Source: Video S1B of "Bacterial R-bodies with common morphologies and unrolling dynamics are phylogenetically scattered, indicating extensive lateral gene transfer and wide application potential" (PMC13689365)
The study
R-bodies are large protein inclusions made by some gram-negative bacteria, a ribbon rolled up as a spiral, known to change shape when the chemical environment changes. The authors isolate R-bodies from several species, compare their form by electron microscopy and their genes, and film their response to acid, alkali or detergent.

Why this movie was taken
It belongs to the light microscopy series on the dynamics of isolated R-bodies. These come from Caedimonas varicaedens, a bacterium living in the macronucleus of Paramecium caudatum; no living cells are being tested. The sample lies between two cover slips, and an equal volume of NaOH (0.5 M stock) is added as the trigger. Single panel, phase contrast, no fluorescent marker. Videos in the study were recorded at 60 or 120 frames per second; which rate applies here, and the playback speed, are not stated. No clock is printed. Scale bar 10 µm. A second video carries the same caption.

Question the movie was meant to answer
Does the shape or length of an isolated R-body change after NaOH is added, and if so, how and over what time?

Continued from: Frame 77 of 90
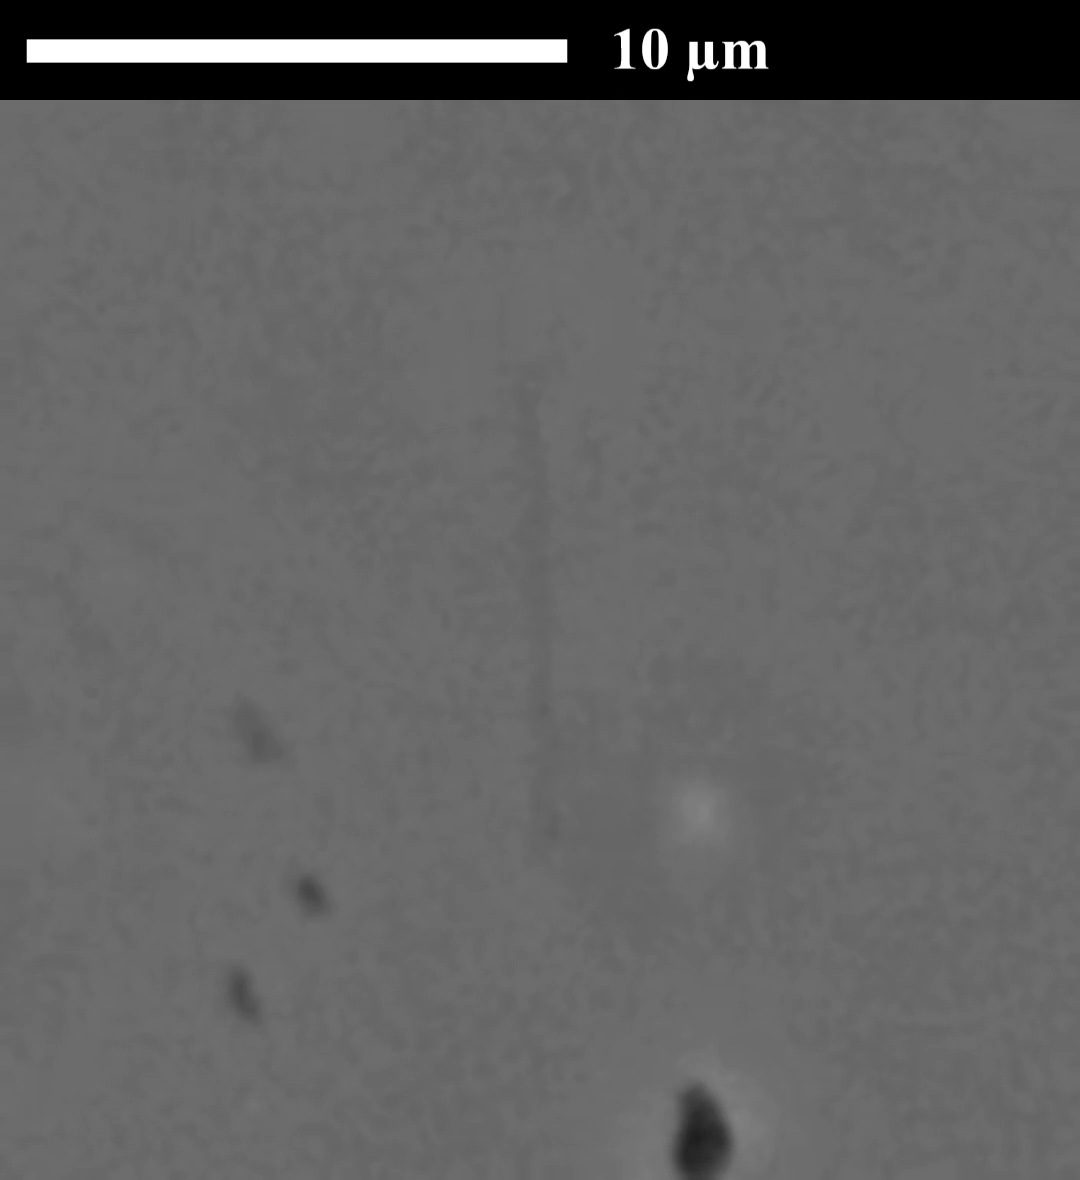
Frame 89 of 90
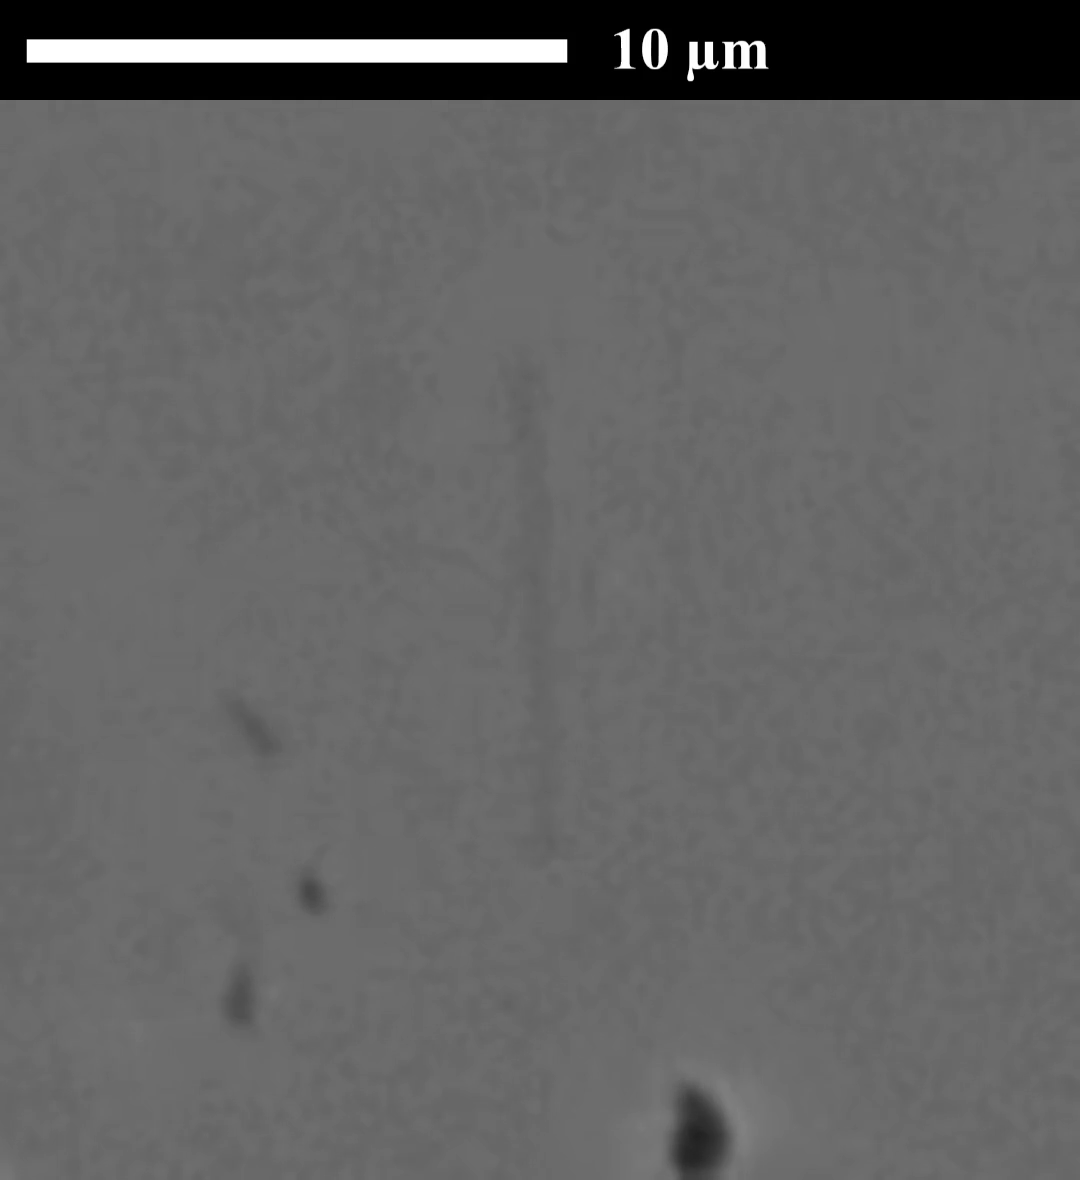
The opened R-body has nearly stopped turning and stays unrolled, lying within a few degrees of the flow. Its length remains about 9 µm, and both ends move by no more than roughly 0.1 µm, while a bright out-of-focus particle still passes at about 0.8 µm per frame before vanishing near the large mass. On a tethered, fairly stiff ribbon, drag exerts little turning force once it is aligned. The 7° offset I gave earlier was probably somewhat too large, judging by this particle's course.

The ribbon looks slightly broader and clearer at the end, probably through focus or tilt, since its length is unchanged. It has stayed open for about 55 frames, roughly 0.45 to 0.9 s if these are consecutive camera frames, with no rewinding.

The other bodies only change pose: the curved one straightens upright and the elongated one sharpens without lasting growth. The movie therefore shows one fast, sustained extension after NaOH addition, though local pH and reversibility remain unknown.

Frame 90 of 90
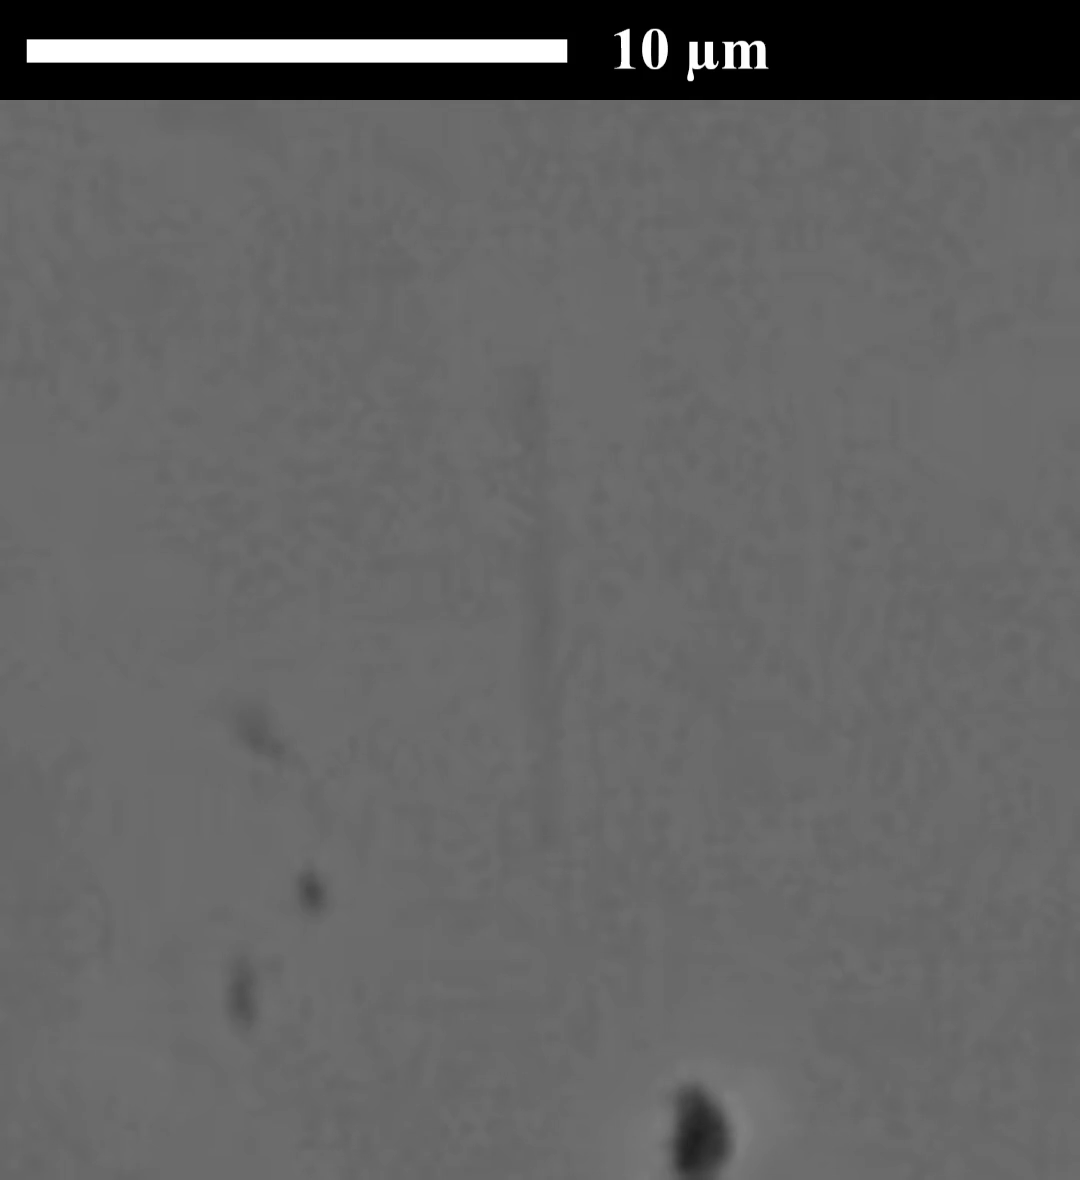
The opened R-body ends the movie still unrolled. Its length is about 9 µm within the error of locating its pale ends, and it shows no rewinding or further turning beyond about 0.1 µm. It looks fainter than one frame earlier, so the broader, clearer look I noted was probably flicker in a very low-contrast ribbon and not a change in the protein. The elongated body blurs again without lengthening, and the other bodies stay compact.

For this one R-body, the coil stayed closed for about 30 frames, opened more than tenfold within about four, and then held its extended form for over 50. That sequence fits stored strain released past a threshold, with alkali the likely trigger, and not a gradual swelling. The movie cannot show the local pH, whether flow helped, whether the ribbon can roll up again, or why its neighbours did not respond; some may not be intact R-bodies.

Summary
An R-body is a ribbon of Reb proteins wound into a compact coil. Its assembled layers probably store strain that a chemical change can release without ATP. Here the round body, about 0.8 µm across, stayed closed and in place for about 30 frames while liquid streamed past. Between frames 31 and 36 it opened into a pale, nearly straight ribbon or tube of about 9 µm, more than ten times its rolled diameter. Its dense remnant moved with the leading end and faded as the protein spread out, leaving a small dark spot at that tip, perhaps a few turns that never opened.

The extended form then lasted over 50 frames. Its upstream end stayed near the coil site while the other swung about 14° toward the flow, as drag on an anchored, fairly stiff structure would produce. The other bodies stayed compact, showing only small changes in pose, place and contrast. If these are consecutive camera frames, opening took roughly 30 to 70 ms, and the whole movie lasts 0.75 to 1.5 s.

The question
Yes, for one R-body: it changed from a compact coil to an extended form about 9 µm long. Frames 1 to 31 show it closed, 32 the first displacement, 36 the full extension, and 41 to 90 a length stable within measurement error, without rewinding.

The movie answers the question partly. The change in shape and length is clear, but its duration in seconds depends on an unstated frame rate. Alkali is the likely trigger, yet the time of NaOH arrival and the local pH are unseen, and no flow-only control is shown. The companion alkali movie of this species supports the result: three round bodies open within about eight frames. It also limits it, because one of those ribbons, after staying about 10 µm long for nearly 200 frames, curls, thickens and shortens to about 3 µm. The present movie ends too early to tell whether this ribbon would do the same, and reversibility by a return to lower pH was not tested.

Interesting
First, opening occurs in bursts. The dense remnant jumped about 2.7 µm, nearly paused, then the tip advanced nearly 4 µm and about 2 µm in successive frames. In the companion movies, an R-body in alkali and one in acid also stop part-way with a dense remnant before opening fully. Layers may release in groups, or the coil may catch on the glass. Confidence is moderate; filming many openings at over 1,000 frames per second, on non-stick glass, would test this.

Second, neighbours within about 15 µm did not open. They may have different thresholds, local exposure or maturity, or may not be R-bodies. In the companion alkali movie every isolated round, dense body opens while the irregular clump beside them never does, which favours the last reading. Yet in the acid movie one round body stays closed throughout, so thresholds or attachment may matter too. Stepped pH in a flow cell with a pH dye, followed by electron microscopy of the same bodies, could separate these.

Third, the ribbon stayed nearly straight while pivoting at one end, suggesting stiffness useful for pushing on a membrane. Flow could keep a softer ribbon straight, but in the companion alkali movie one R-body extends mostly against the flow and stays straight, so flow is not needed to drive opening or set its direction. Later bending of that same ribbon shows that stiffness is not permanent in alkali. Confidence is moderate; measuring thermal bending without flow, or pressing extended R-bodies against lipid vesicles, would test this.

